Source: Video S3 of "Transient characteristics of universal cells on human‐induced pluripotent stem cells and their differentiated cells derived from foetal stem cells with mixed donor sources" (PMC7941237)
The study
The authors reprogram human amniotic fluid stem cells, from one donor or from the pooled fluid of 2 or 5 donors, into induced pluripotent stem cells (hiPSCs) with Sendai virus vectors and no gene editing. They differentiate these into other cell types and test how the cells respond to immune cells from unrelated people.

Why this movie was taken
It shows cardiomyocytes differentiated from the two-donor line, hiPSCs (mix-2), after treatment with allogeneic mononuclear cells from human blood (a mixture including T cells, B cells, NK cells and monocytes). The text gives the treatment for these videos as more than 5 days. It is a single green fluorescence view. The green dye is not named for the movie; the paper's live/dead kit stains live cells green and dead cells red, so this is probably the live stain, but that is not certain. No red channel is visible. Scale bar 100 µm. No clock is printed, and the frame interval is not stated.

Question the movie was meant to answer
What is the state of the cardiomyocyte culture after contact with mononuclear cells, and is there any movement in it, where and with what pattern?

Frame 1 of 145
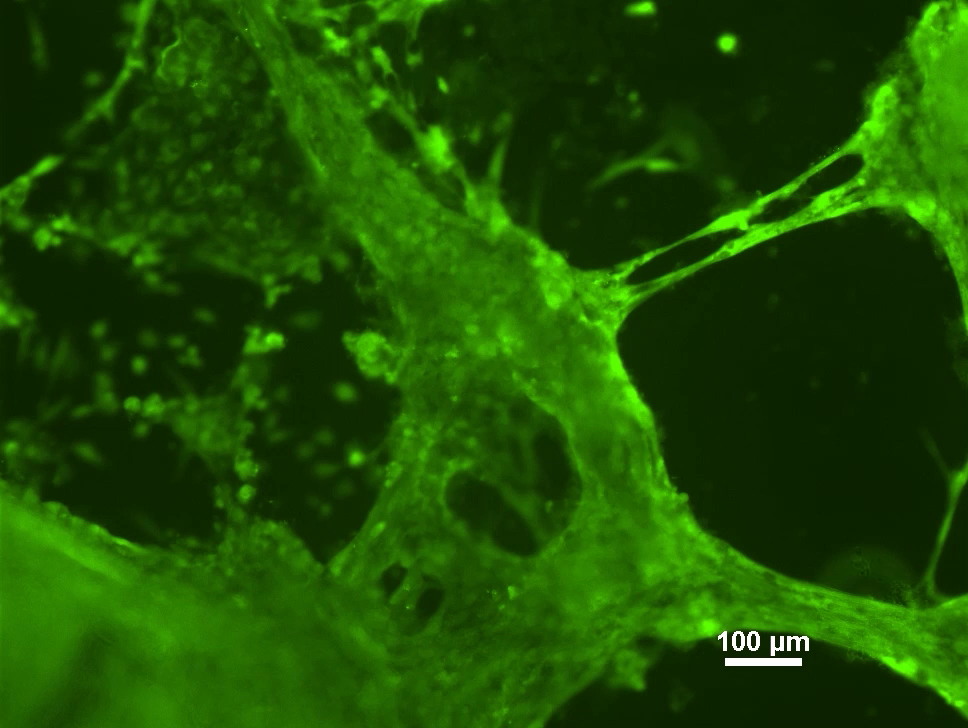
These cardiomyocytes, derived from hiPSCs that came from two donors' amniotic fluid cells, have formed a connected tissue: thick cords more than 100 µm wide merge into denser masses, and thin strands a few hundred micrometres long tie one mass to another. In such cultures, cardiomyocytes typically fire spontaneously, calcium entry triggers further release from the sarcoplasmic reticulum, sarcomeres shorten, and gap junctions pass the excitation on so that neighbours contract together. The experiment asks whether this survives days with unrelated blood mononuclear cells, whose T cells can attack mismatched HLA and whose NK cells can kill targets lacking suitable self-HLA.

The tissue is still physically continuous and broadly stained. If the dye is the live stain, most of its cells have working esterases and intact membranes; without a dead-cell channel, cell death cannot be excluded. The cords have smooth, concave edges and lengthwise texture, as expected of tissue under tension between anchor points, though sarcomeres are not resolved. Small rounded cells lie singly and in clumps beside the cords; they could be mononuclear cells or detached cells from the culture, and the stain cannot tell them apart. The gaps may reflect tissue compaction rather than immune damage. Beating cannot be judged from one frame.

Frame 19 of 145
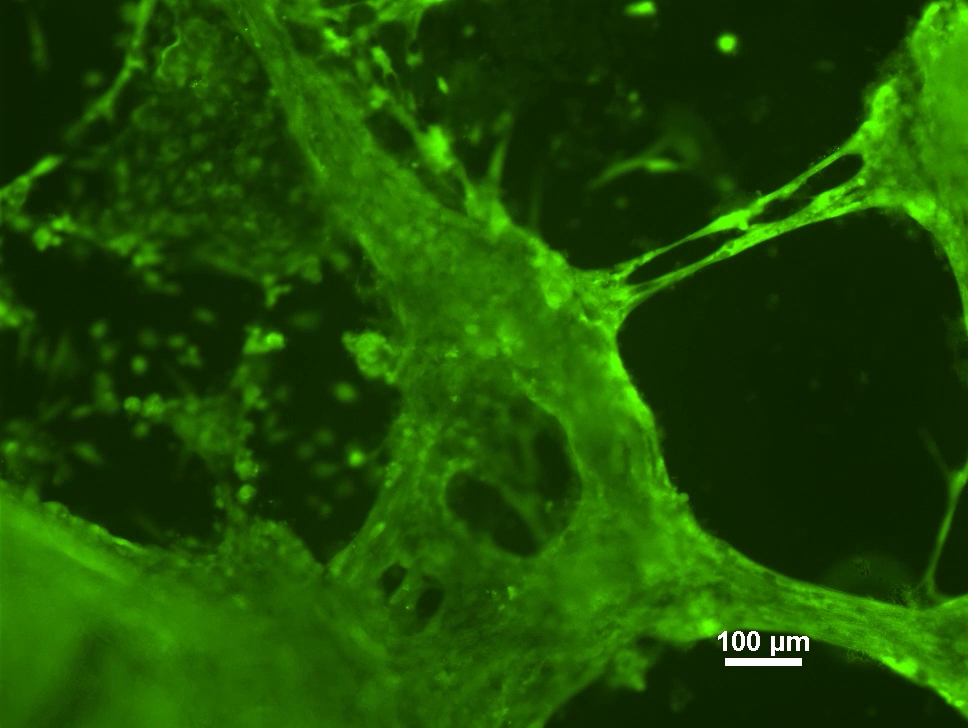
The cardiomyocyte tissue is mechanically quiet over this interval. The cords, the paired strands to the neighbouring mass and the rims of the openings hold their shape and position, with no shortening and recoil that stands out from frame-to-frame flicker. Even the cord bordering the large cell-free gap, where a pull should show as a displaced edge, stays in place.

This could be the resting phase between spontaneous beats, when cytosolic calcium is low and the sarcomeres are relaxed. It could also mean that this region does not contract, or that its contractions are too small or brief to see here. With the frame interval unknown, the pause cannot be converted into a beat rate.

The cells also keep their stain and attachments, and the rounded cells beside the cords do not visibly migrate, so no immune attack or detachment is seen. That says little about slower killing, which typically takes minutes to hours.

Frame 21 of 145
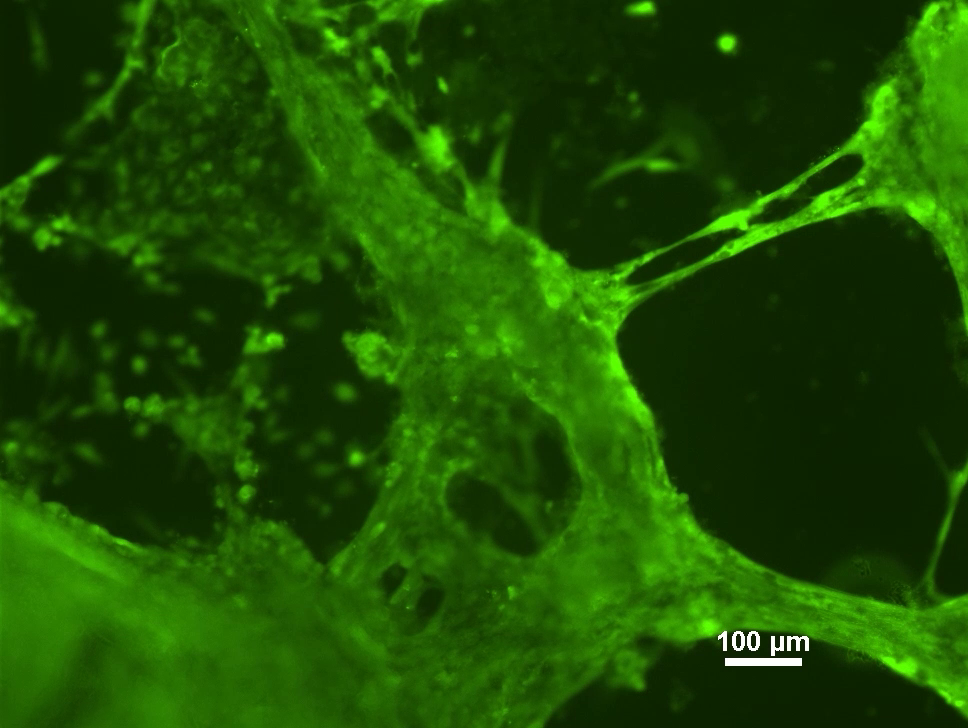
The cord may just be starting to contract, but the evidence here is barely above rest. The small openings near the cord's base and the root of the paired strands shift by only about 0.4 µm in the last frame, and the free edge beside the large gap by about 0.2 µm. The directions differ: the openings move into the cord and the strand root moves along the cord toward its base. Drift of the whole field would move them together, and loose cells stay put, so a local pull fits better. Only a larger pull, a recoil or a repeat would establish a beat.

If it is a beat, calcium is probably beginning to rise and the first cross-bridges are taking up slack before the tissue shortens. Transmission of a pull from deeper tissue would look much the same. The far ends of the strands and the neighbouring mass have hardly moved. This tempers the earlier reading of quiet tissue, which may have been a rest phase. The cords stay continuous and stained, and no cell visibly rounds up, detaches or bursts.

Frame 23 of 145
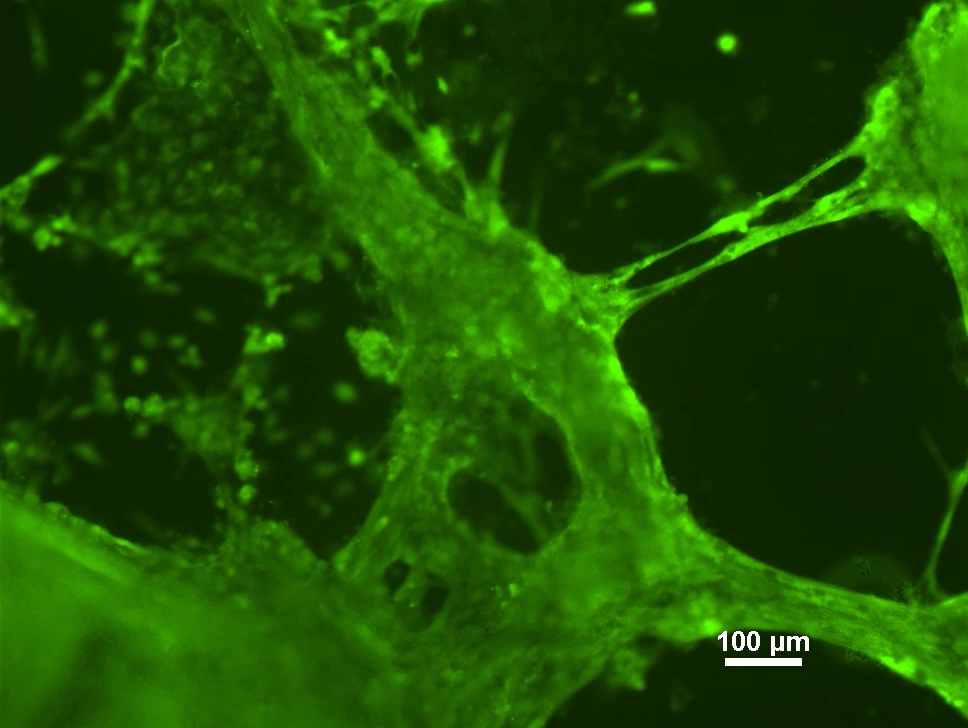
The cord is now contracting, which confirms the faint pull of the last note. Its parts converge on a middle that stays almost still: the flank around the small openings at the base moves inward by about 7 µm, the strand root slides about 6 µm along the cord toward the base, and the gap-facing edge and the rounded clump opposite each move in by about 3.5 µm. Most of this happens in one frame. Loose cells in the gaps hold their places, so neither stage drift nor a focus change explains the opposed movement. Strand root and base approach by about 12 µm while the width narrows by about 5 µm, so shortening is mainly lengthwise.

Cardiomyocytes across the cord are probably shortening together, as expected if gap junctions spread the excitation and calcium then engages the sarcomeres, though this movie shows neither. The neighbouring mass moves within the same frame: its end of the strands swings about 4 µm sideways and slightly away from the cord, so it is probably contracting too. The strands between lengthen by about 5 µm, roughly 1%, and hold. No recoil has appeared yet, so relaxation and rhythm remain to be shown.

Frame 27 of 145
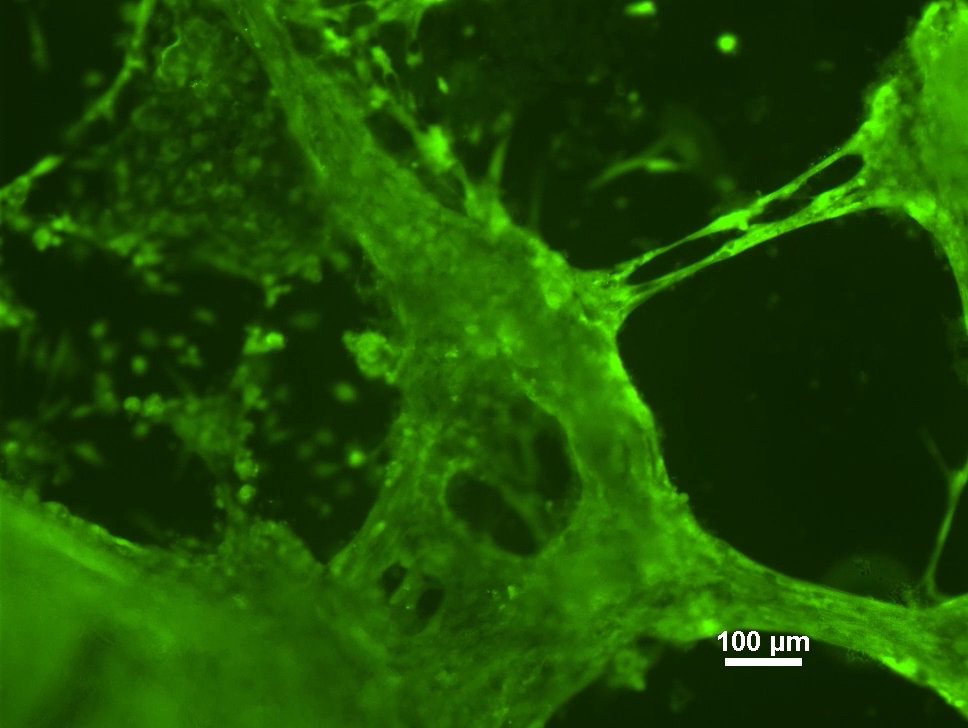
The cord is now relaxing, which supplies the recoil that was missing and makes the earlier shortening a contraction-relaxation cycle, most simply a heartbeat-like twitch. Its parts spread apart again: the small openings and flank at the base move outward by about 6 µm, the gap-facing edge and the rounded clump each by about 3 µm, and the strand root slides back along the cord to its starting place. Most of this is over by frame 25. Loose cells nearby stay put, so the return belongs to the tissue.

Cytosolic calcium is probably falling as SERCA refills the sarcoplasmic reticulum and the sodium-calcium exchanger exports the rest, so cross-bridges detach and stretched titin, matrix and strands restore length. Relaxation is not quite simultaneous. In frame 24 the cord is already about half released while the neighbouring mass still holds its end of the strands at full displacement, and it lets go a frame later. A passively dragged mass would be expected to follow the strand root, so this supports its own contraction, but the lag does not establish the conduction order.

The attachments survive the whole cycle, so at least part of this tissue still works mechanically after the treatment. One cycle does not yet show rhythm.

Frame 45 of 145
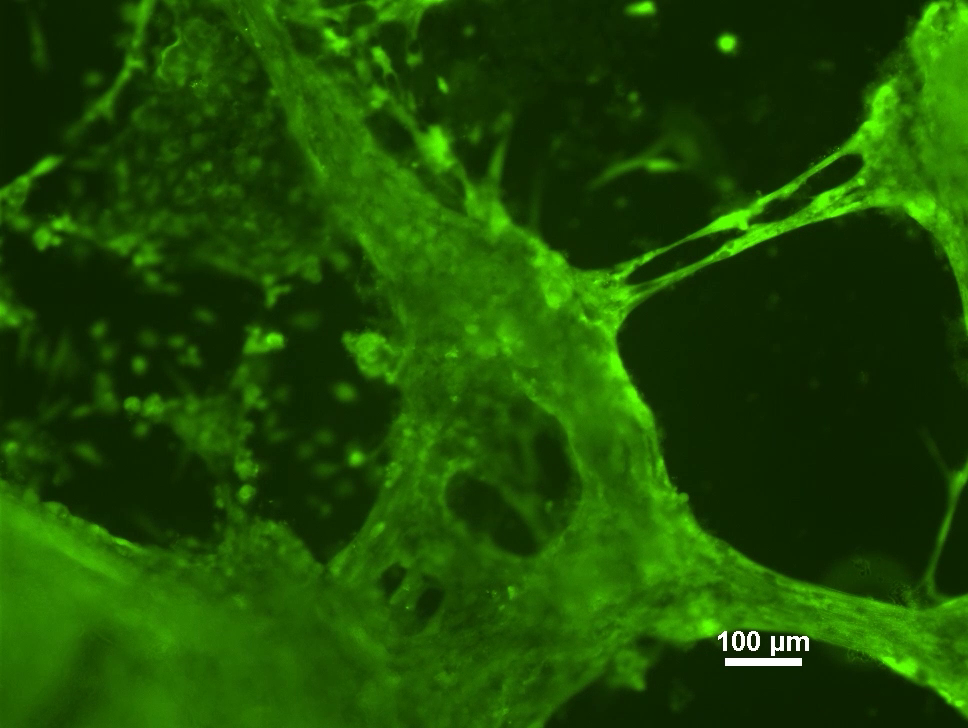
The cardiomyocyte tissue has settled into a rest phase. The cord's gap-facing edge, the root of the paired strands, the rounded clump on the opposite flank and the rims of the openings all hold their relaxed positions, and the neighbouring mass is still too. No second contraction appears. The earlier pull and recoil took roughly eight frames or fewer, while this pause has lasted about eighteen, so the tissue spends longer at rest than in motion.

Cytosolic calcium is probably back at its resting level and the cells repolarised, with pacemaker-like cells drifting slowly toward threshold. This is typical of immature hiPSC cardiomyocytes but not visible here. The return to the same shape suggests elastic recoil without lasting stretch or tearing. Spontaneous beating is still only an inference: one twitch followed by quiet could also be an isolated event, and a repeat is needed to show rhythm. The cells stay attached and stained, with no visible rounding up or bursting.

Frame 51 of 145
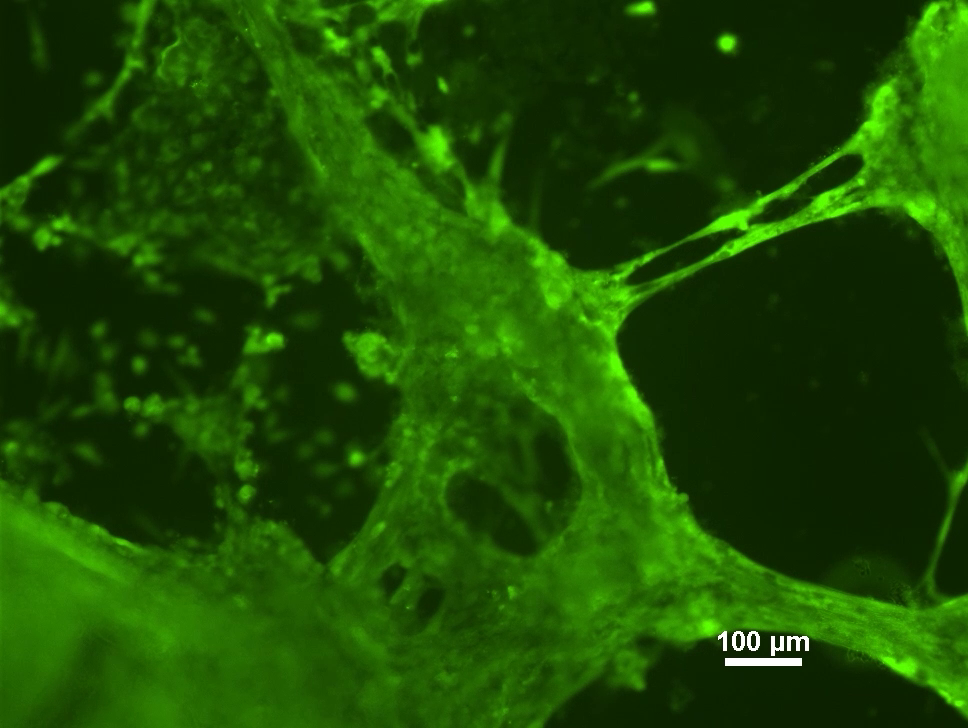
The cardiomyocyte tissue has rested until now, but a second contraction may just be beginning. The cord's parts keep their relaxed positions through frame 50. In the last frame the small openings near the base shift into the cord by about 0.7 µm, and the strand root slides about 0.5 µm toward the base, the same directions and nearly the same faint size as at the very start of the first pull. The gap-facing edge and the neighbouring mass have hardly moved.

That first faint pull came at frame 21, so if this grows into a beat the period is about 30 frames, with shortening and recoil filling only a minor part of it. A long pause before a small synchronous pull would fit slow pacemaker depolarisation reaching threshold, with calcium only beginning to rise, but a shift this small needs confirmation. The resting shape before it was unchanged, which argues against slow creep or progressive loss of attachment after the contraction. Cells remain stained and in place, and no rounded cell visibly moves onto the cord, though so short a window says little about immune killing.

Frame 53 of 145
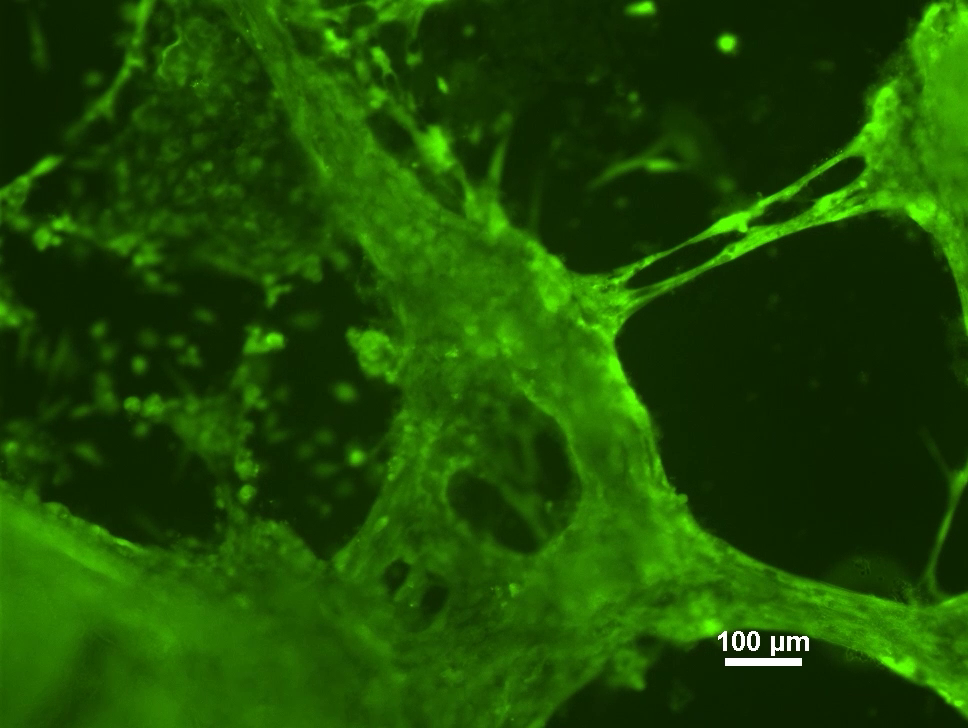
The cord is contracting a second time, so the earlier twitch was not an isolated event. The small openings on its far flank move inward by about 7 µm, the strand root slides about 6 µm along the cord toward the base, and the gap-facing edge and the rounded clump each move in by about 3.5 µm. Loose cells nearby stay put, so the tissue itself is shortening. Most of the shift appears in frame 52 and it peaks in frame 53, a quick onset after the long rest.

The same parts move by nearly the same amounts as in the first contraction, about 30 frames after it began. This suggests a recurring trigger recruiting the same coupled cells, probably pacemaker-like cardiomyocytes reaching threshold and exciting neighbours through gap junctions, followed by calcium release and cross-bridge cycling. Spontaneous beating is now the simplest explanation, although one interval cannot show regularity, and paced or mechanically triggered contraction is not formally excluded. The neighbouring mass moves its end of the strands by about 4 µm, mostly sideways and a little away from the cord, and starts within the same frame.

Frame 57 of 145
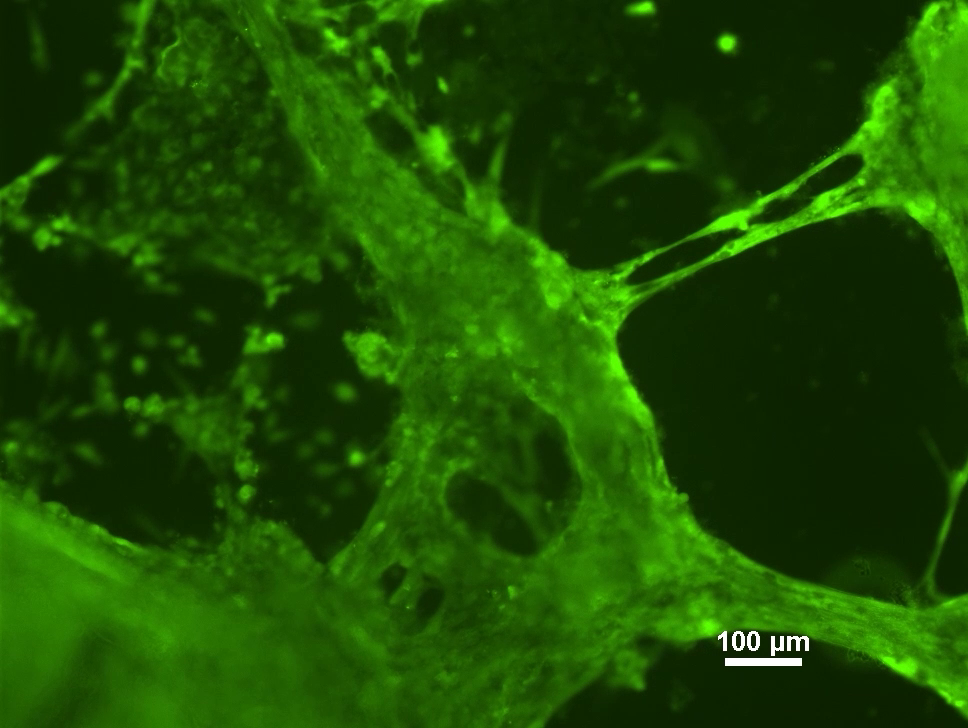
The cord is relaxing from its second contraction, completing another shortening-recoil cycle. The small openings on its far flank move back outward by about 6 µm, mostly within the first two frames, and then nearly hold, while loose cells stay put. The rounded clump, the gap-facing edge and the strand root also regain almost their whole displacement, so the whole cord releases rather than one side of it.

The neighbouring mass lets go a frame later. In frame 54 the cord is already about half relaxed while the mass still holds its end of the strands at full displacement, and that end then eases back mainly between frames 54 and 55. This repeats the order of the first beat and favours active contraction in both tissues, perhaps with a longer-lasting twitch in the neighbour, though coupling through the strands remains a guess.

The twitch again lasts only a few frames, much like the first, so the same cycle of calcium release and removal is probably recurring. Two complete cycles strengthen the case for spontaneous beating, but regularity needs a third. The strands survive both pulls without tearing, and no cell visibly detaches.

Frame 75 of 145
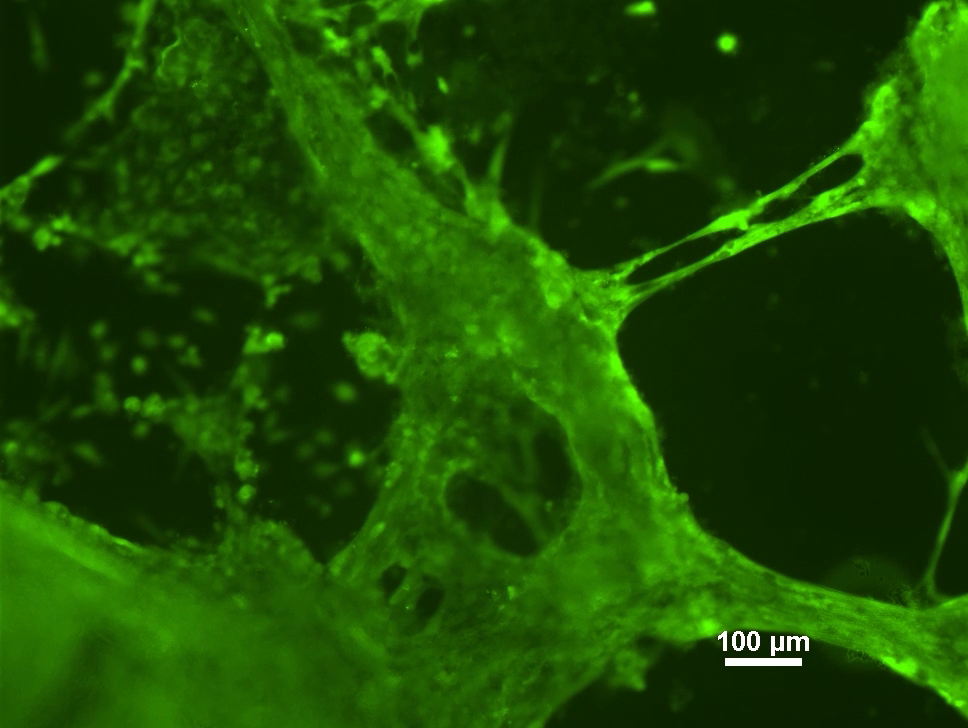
The cardiomyocyte tissue is resting again after its second contraction. The cord's gap-facing edge, the strand root, the rounded clump and openings on its far flank and the neighbouring mass all hold their positions for about eighteen frames, apart from a last half micrometre of slow recoil at the cord's base. Relaxation was therefore essentially complete by frame 57 on both sides of the cord.

This pause resembles the rest after the first twitch. Calcium is probably low and cross-bridges mostly detached while pacemaker-like cells drift toward threshold, although none of this is measured here. The two contractions began about 30 frames apart, so a regular rhythm would bring a third in the low 80s. The present quiet fits that prediction but does not yet test it.

The strands remain intact and the cells attached and stained, with no visible rounding up or bursting.

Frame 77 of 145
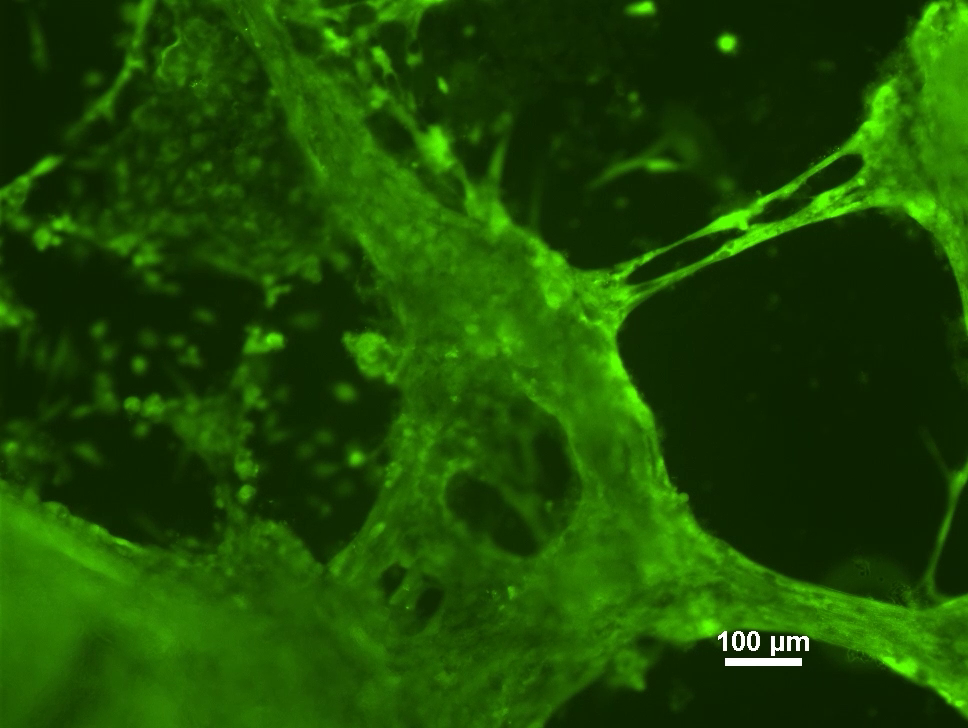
The cardiomyocyte tissue is still in its rest phase, with no third contraction yet. The cord's gap-facing edge, the strand root, the rounded clump and small openings on its far flank, and the neighbouring mass all keep their relaxed positions. The broad, thick mass at the cord's base also shows no displacement that stands out from flicker, so there is no sign of an early pull starting there and spreading into the cord.

This is about 24 frames after the second contraction began, still short of the roughly 30-frame interval between the first two, so the quiet remains compatible with a regular rhythm without testing it. Membrane potential in pacemaker-like cells is probably still below threshold, with calcium low and cross-bridges mostly detached. The strands, attachments and stain are unchanged.

